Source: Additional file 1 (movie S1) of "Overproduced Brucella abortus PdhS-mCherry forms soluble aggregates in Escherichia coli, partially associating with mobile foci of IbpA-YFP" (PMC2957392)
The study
The authors overproduce a Brucella abortus histidine kinase, PdhS, fused to mCherry in Escherichia coli, and examine the state and location of the protein in the cells at different stages of stationary phase, and how this relates to the chaperone IbpA, a known marker of inclusion bodies.

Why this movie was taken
It follows both proteins over time in living cells. The E. coli MG1655 cells carry a chromosomal ibpA-yfp fusion and a high-copy plasmid for PdhS-mCherry. They were grown to middle stationary phase (t12, 12 h after the culture reached maximal turbidity), then placed on an agarose pad with rich LB medium at 37°C. IbpA-YFP is shown in yellow and PdhS-mCherry in red, merged in a single panel of wide-field fluorescence. One frame every 2 min, 19 frames; no clock or scale bar is printed.

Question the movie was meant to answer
Where are IbpA-YFP and PdhS-mCherry within each cell, and do their positions, brightness or relation to each other change with time?

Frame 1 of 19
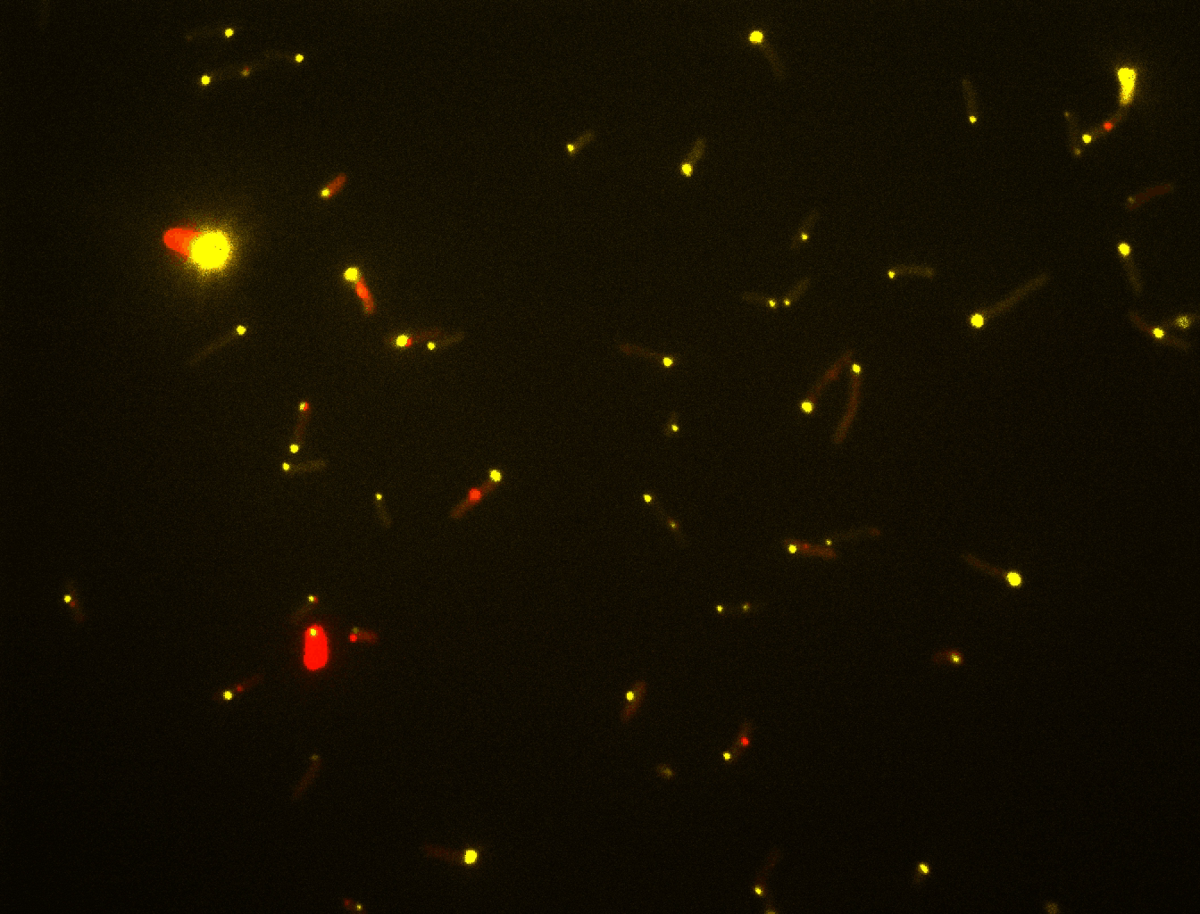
These are E. coli cells leaving stationary phase, where the cell must manage both a foreign protein made in excess and its own damaged proteins. IbpA is a small heat-shock protein that binds misfolded polypeptides and keeps them accessible to the DnaK and ClpB chaperones, so a compact IbpA-YFP focus usually marks aggregated protein. PdhS, a Brucella histidine kinase, may collect in such inclusion bodies or form assemblies of its own. Following both proteins in living cells on fresh nutrients tests whether they stay together, move or dissolve.

At the start, most visible cells hold one compact IbpA-YFP focus, typically at or near a pole, with only faint signal in the cytoplasm; several hold a second, often smaller focus elsewhere. In growing E. coli, IbpA-marked aggregates diffuse passively and are held in the polar space because the crowded nucleoid hinders them (PMC3636022), which probably applies here. PdhS-mCherry is far more uneven: faint and diffuse in many cells, condensed into a focus in some, and filling a few, probably reflecting differences in plasmid copy number or expression. The two proteins do not simply coincide. One cell carries PdhS near its middle and IbpA at a pole, while others have the foci touching side by side. Very bright IbpA signal can hide PdhS beneath it, so some overlaps may be missed. A single frame cannot show whether any focus is mobile.

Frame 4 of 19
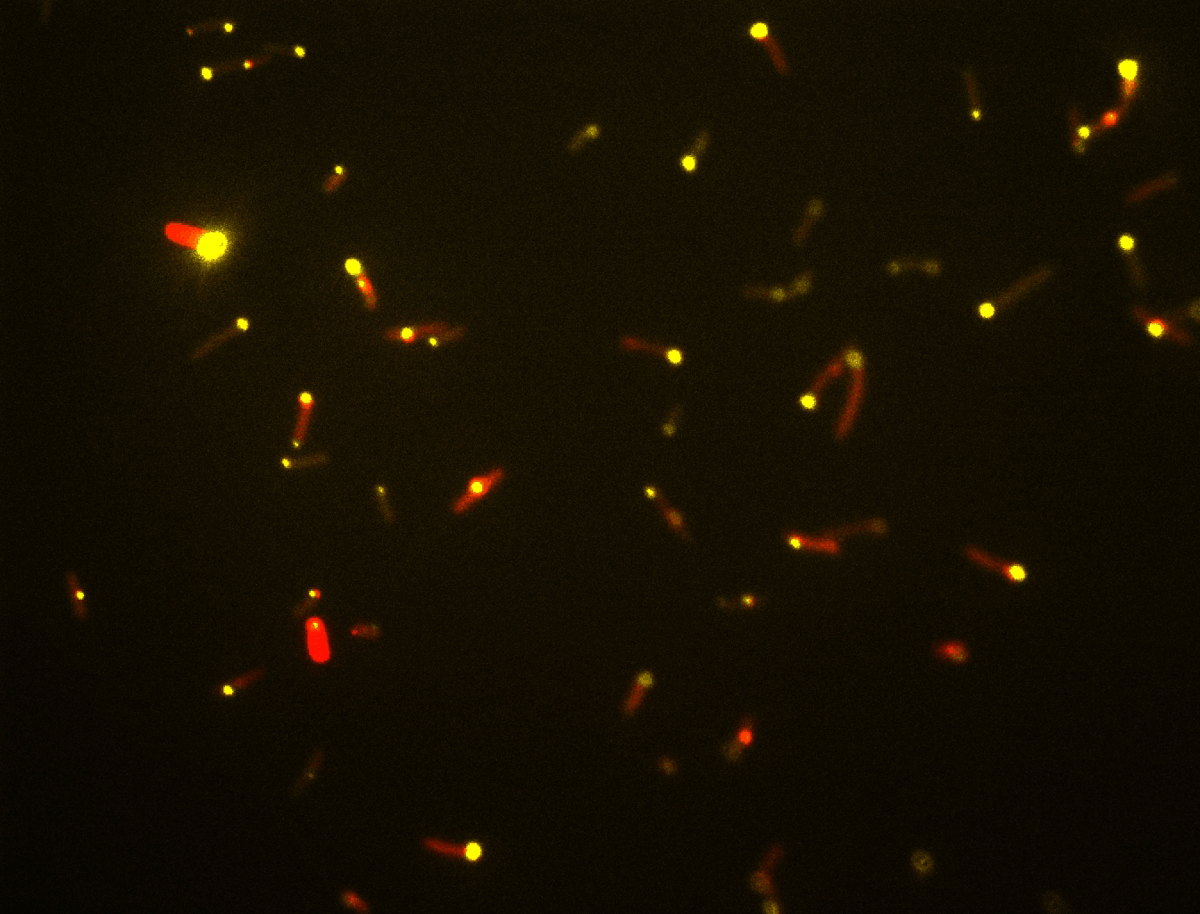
IbpA reaches PdhS assemblies within minutes, by moving foci and by gradual build-up on assemblies that stay put. In the cell that began with PdhS near its middle and IbpA at one pole, the IbpA focus lies against the PdhS focus after 2 min, overlaps it by 4 min and is still there at 6 min, a real change of position. In a cell with IbpA at both ends, the focus at the end without a PdhS assembly falls to about half by 6 min, while the one at the PdhS-bearing end more than doubles. In a chain of cells, IbpA on a PdhS focus nearly doubles without any visible focus arriving. IbpA probably binds client protein in PdhS assemblies; subunit exchange or particles too small to resolve could feed the gradual gain.

Other IbpA foci also shift, one leaving a pole for mid-cell and others switching ends, while many large polar foci stay put.

PdhS-mCherry rises in the cytoplasm of most cells, typically about threefold. Release from assemblies, new synthesis, or mCherry maturing as oxygen returns could each explain this. Some dimmer, ring-like IbpA foci reflect focal drift, so they are not evidence of dissolution.

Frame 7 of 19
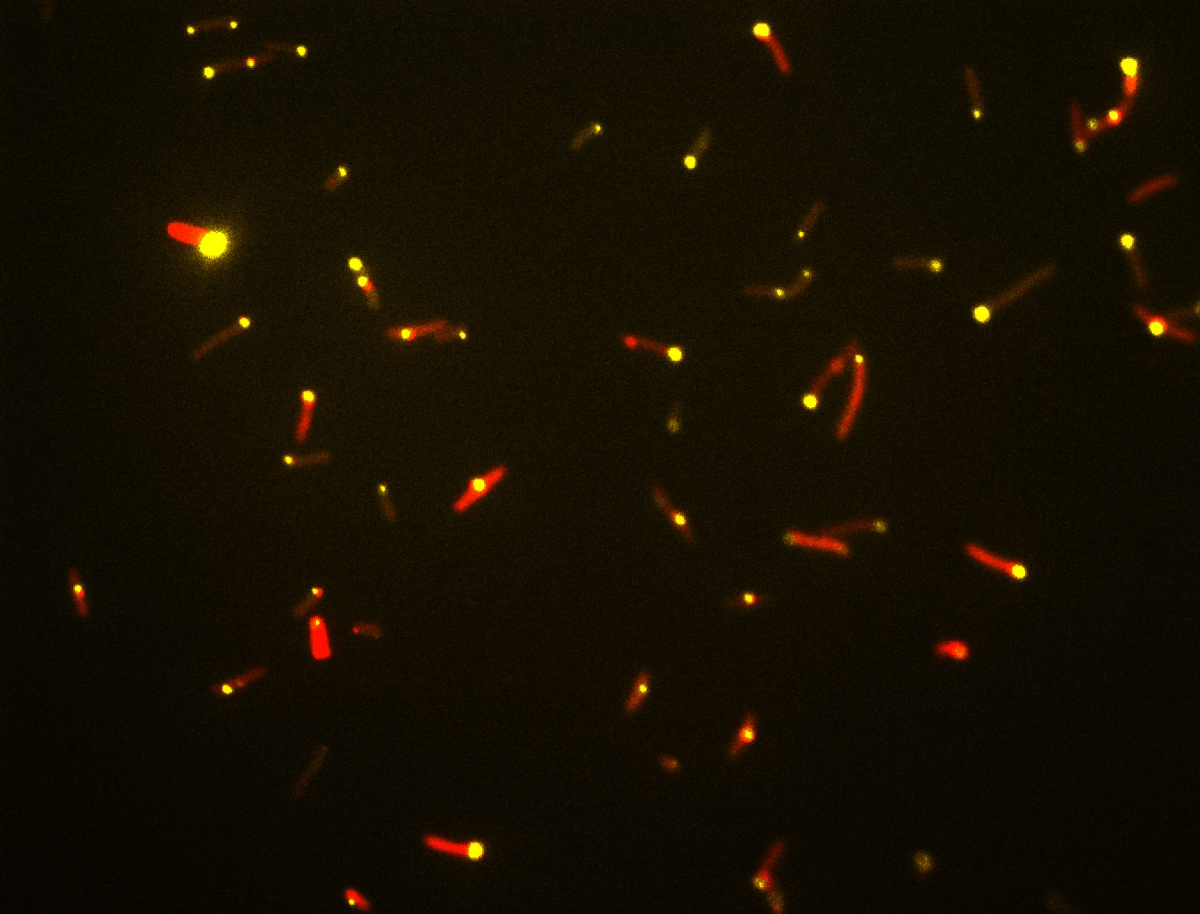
IbpA is being redistributed within cells toward PdhS assemblies, so the earlier encounter was not a one-off. In at least four cells that began with IbpA at two positions, or at an end apart from PdhS, the focus away from PdhS has lost more than four fifths of its starting signal by 12 min, while IbpA at the PdhS site has grown about two- to sixfold. In one of them both the small IbpA focus and an IbpA-containing PdhS focus are visible at 8 min, and only the latter at 12 min. The two signals trade places over several frames, which suggests exchange of IbpA or of small unresolved particles as much as capture of whole foci. Focal drift alone would not dim one end steadily while the other brightens.

PdhS may not be the only attractor. One cell with no visible PdhS focus also moves its IbpA gradually from one end to the other, so large aggregates may simply grow at the expense of small ones. Capture is not universal either: one small IbpA focus travels past mid-cell to a pole, and another cell keeps PdhS and IbpA at opposite poles. The pair that met first still overlaps.

Cytoplasmic PdhS-mCherry keeps rising in most cells while PdhS foci persist, so the rise does not require their wholesale dissolution; its source remains open.

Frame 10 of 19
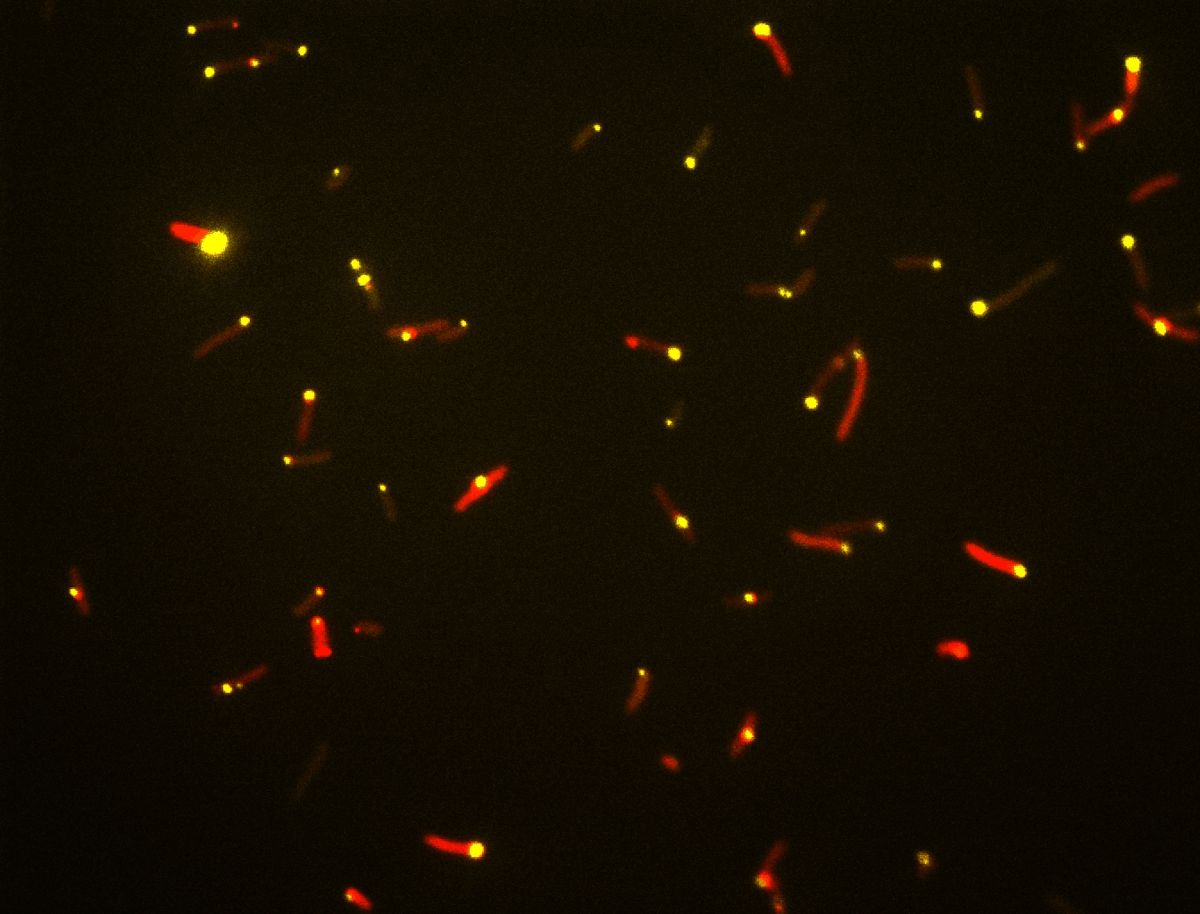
IbpA continues to leave some cell ends while it accumulates elsewhere, and losing it does not dissolve the PdhS assembly. In one cell with IbpA at both poles at 12 min, one pole shows a PdhS focus with little IbpA by 16 and 18 min, while the opposite pole, which also carried PdhS, has gained the chaperone. IbpA has therefore probably been redistributed within that cell rather than lost. In a chain of cells, the IbpA focus apart from PdhS is almost gone by 18 min, while the one on PdhS is bright. Where PdhS shows as a crescent beside IbpA, the offset was already present earlier and becomes clearer as the bright IbpA signal shrinks, so it does not show IbpA moving to the edge.

Free IbpA foci remain highly mobile: one crosses to the opposite pole by 16 min, another switches ends and returns, and two in neighbouring or joined cells come close together without clearly fusing. Large polar foci mostly stay put, probably because bulky aggregates diffuse slowly and the nucleoid confines them.

The cytoplasmic PdhS-mCherry rise is no longer general. It levels off, and nearly half the cells dim, including one very bright cell, through dilution, turnover or bleaching, while others stay bright or still gain.

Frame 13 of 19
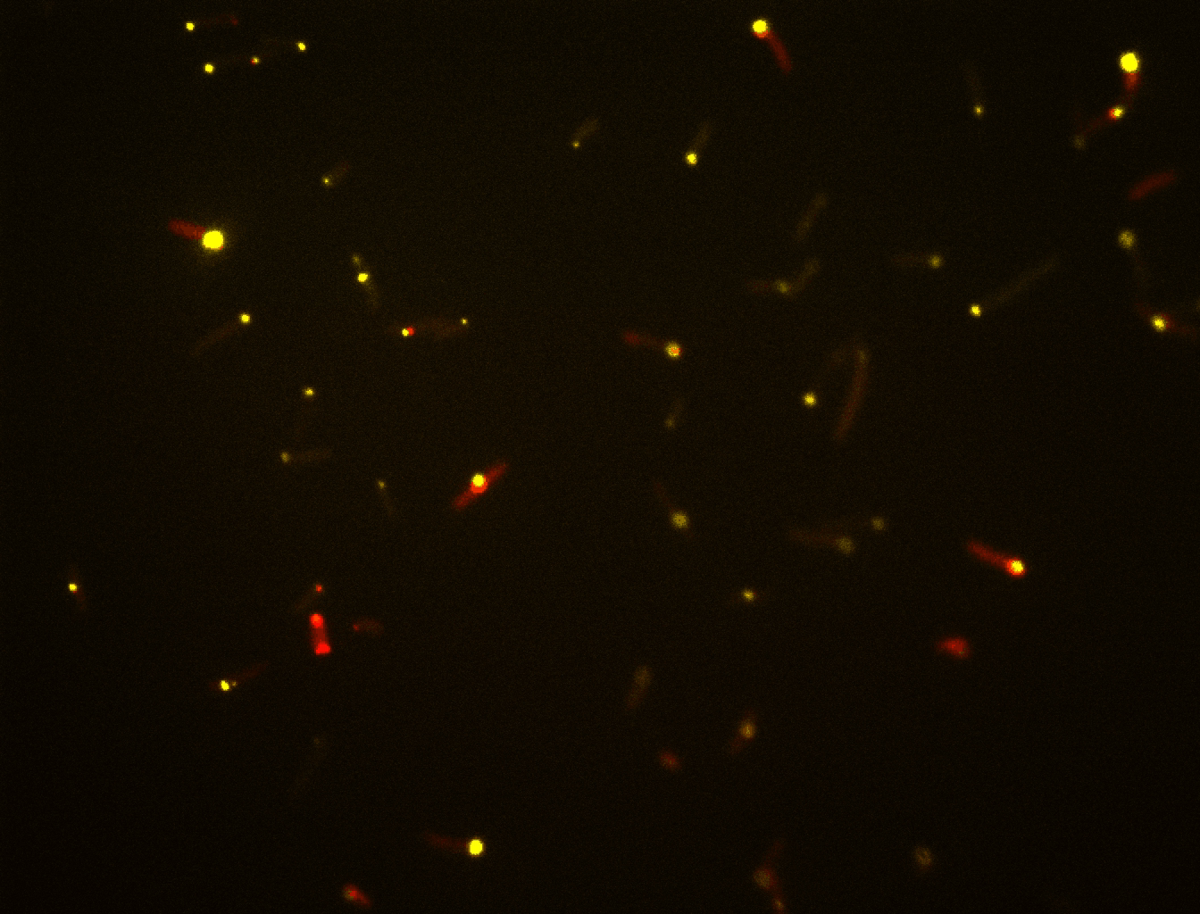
PdhS assemblies and IbpA foci outlast a general fall in diffuse PdhS-mCherry, so the condensed material is not simply dissolving into the cytoplasm. The decline runs through 20 and 22 min and is steep by 24 min in nearly all cells, leaving typically about a quarter of the 18 min signal; IbpA-YFP foci also lose about a third of their signal between 22 and 24 min. No cell has visibly elongated or divided enough to dilute the protein that much, so my earlier dilution idea looks weak. Bleaching or changed illumination is likelier, because both proteins dim together across cells, though proteolysis remains possible; saturated foci could hide a similar loss.

With less cytoplasmic signal, PdhS assemblies stand out around or beside IbpA at mid-cell in one cell and at a pole in another. One short cell keeps PdhS at both ends but IbpA at only one of them, and another cell still has PdhS at the pole opposite its IbpA, so a bright PdhS assembly does not always hold much of this chaperone.

Small IbpA foci stay mobile: in two cells the focus appears at the opposite end between 22 and 24 min, while large polar foci remain in place. In another cell the polar IbpA focus has nearly gone, while the one nearer the middle remains bright. Ring-shaped foci reflect defocus rather than disassembly.

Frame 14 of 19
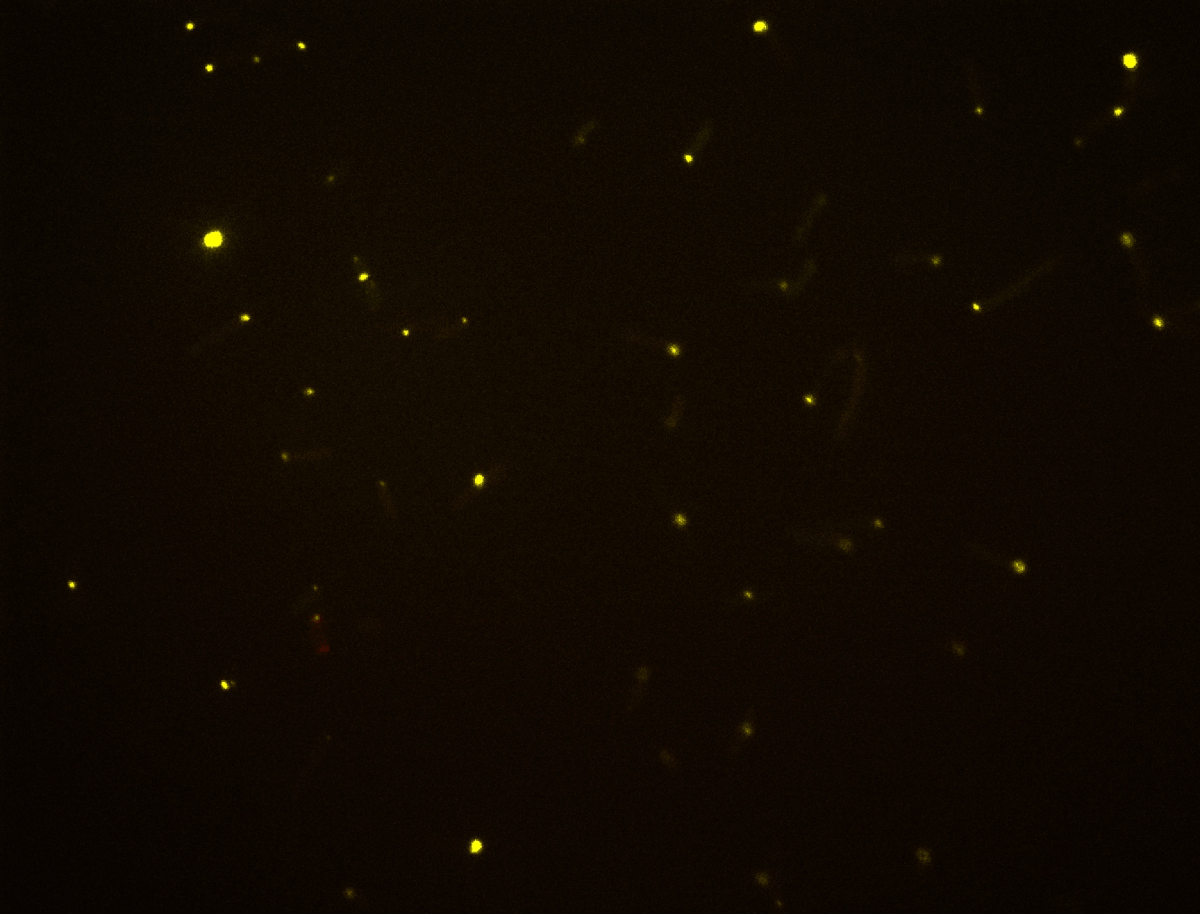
IbpA foci hold their places while nearly all PdhS-mCherry signal disappears between 24 and 26 min, from assemblies and cytoplasm alike. The mid-cell PdhS assembly is no longer distinguishable, yet its IbpA focus stays, and only the short cell with PdhS at both ends keeps a faint trace. So sudden and shared a loss, without matching dispersal of IbpA, argues against dissolution, which would only spread PdhS through the cytoplasm, and against proteolysis, which should vary between cells. Bleaching or a change in detection is likelier. The medium's own background in the PdhS channel does not fall, so excitation of mCherry has probably not simply stopped, although the processed movie cannot settle the cause. The PdhS assemblies may still be present but unseen.

Losing PdhS signal also leaves IbpA alone in view: the IbpA focus at one end of the short cell persists, and another small one is clear where its neighbour's PdhS focus was. Most IbpA foci barely move in this interval, although they typically lose about another third of their brightness, much as in the previous 2 min, so the fading of IbpA does not share the abrupt PdhS loss.

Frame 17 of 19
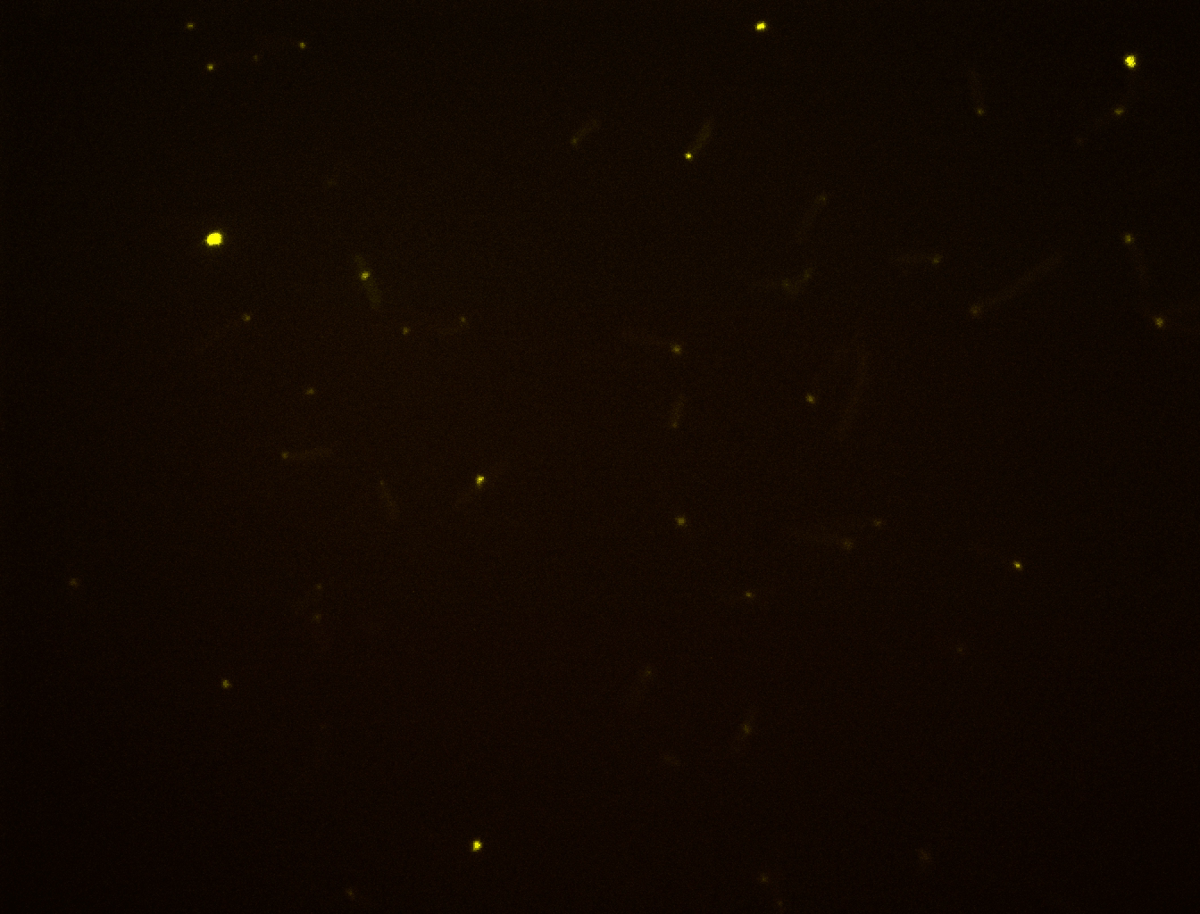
IbpA-marked particles keep their positions while their YFP signal fades between 26 and 32 min. The large foci stay anchored at poles or within the cell body. Their loss of brightness comes with no clear rise in diffuse cytoplasmic IbpA, so chaperone-driven disaggregation is not supported. The background from the medium also loses yellow signal, pointing to bleaching or weaker excitation, although some turnover of IbpA cannot be excluded.

Small IbpA particles can still move: in one cell the focus leaves its end, lies farther inside by 30 min and is back near that end at 32 min, which looks like diffusion in a confined space. Several foci blur at 30 min and sharpen again at 32 min, so this is focal drift rather than swelling or dispersal.

The last PdhS-mCherry trace, in the short cell, is gone by 28 min, so whether IbpA still touches PdhS can no longer be judged. No cell has visibly divided, consistent with a lag after stationary phase.

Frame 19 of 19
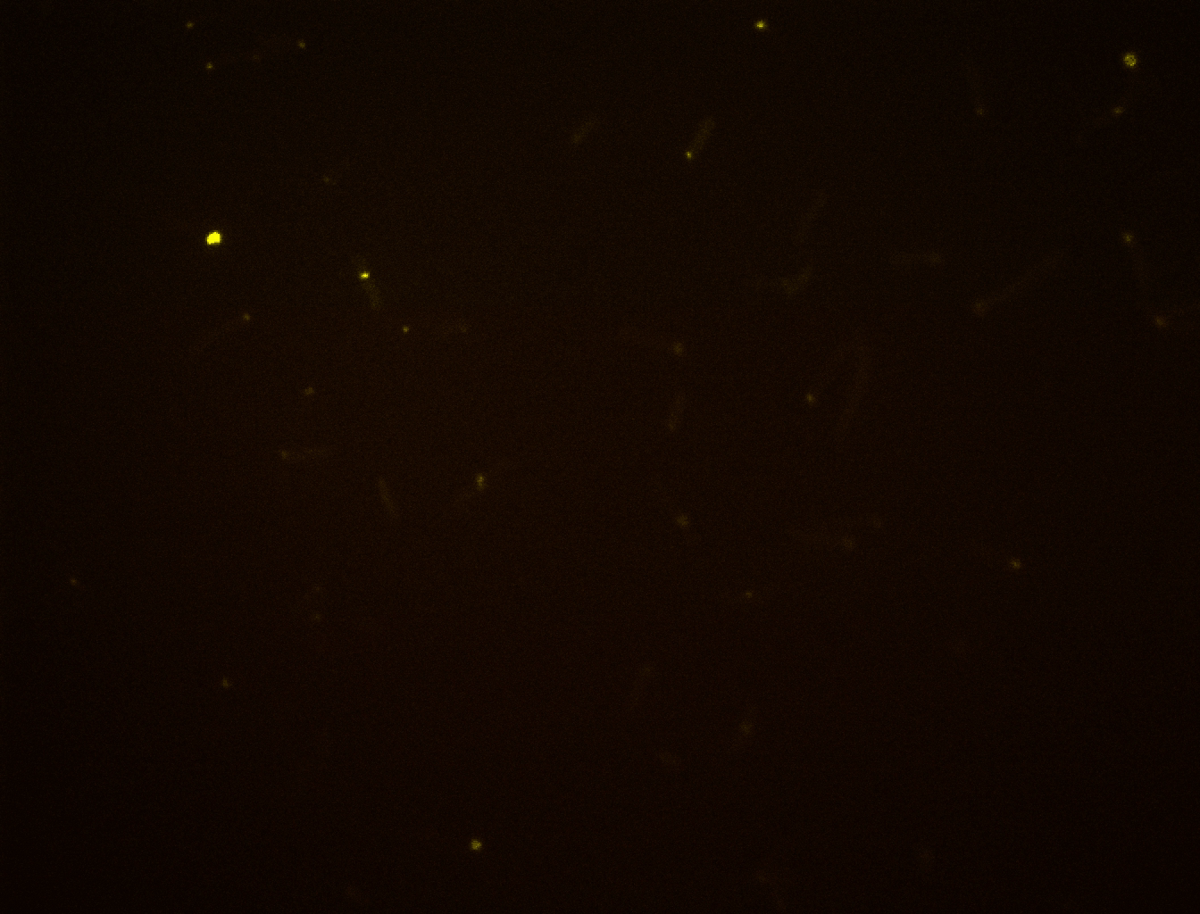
IbpA-marked aggregates largely stay in place through the final 4 min, with large foci still compact at poles or within the cell body after 36 min on rich medium. Most continue to fade without a matching rise in cytoplasmic IbpA-YFP, which again favours bleaching over dissolution. Many foci blur at 34 min and partly sharpen by 36 min, so focal drift still limits what can be said about small particles.

One short cell does lose its faint polar IbpA focus by 34 min and looks evenly filled at 36 min, although nearby foci remain sharp. Dispersal, movement out of focus or bleaching to the cytoplasmic level could each explain this.

Over the whole movie, IbpA is redistributed inside cells: small particles move, and in several cells one focus shrinks while another, usually at a PdhS assembly, grows. Most large aggregates stay anchored. With PdhS-mCherry undetectable, the movie cannot show whether those contacts last or whether PdhS assemblies eventually dissolve. No cell has visibly divided, so their fate during regrowth remains untested here.

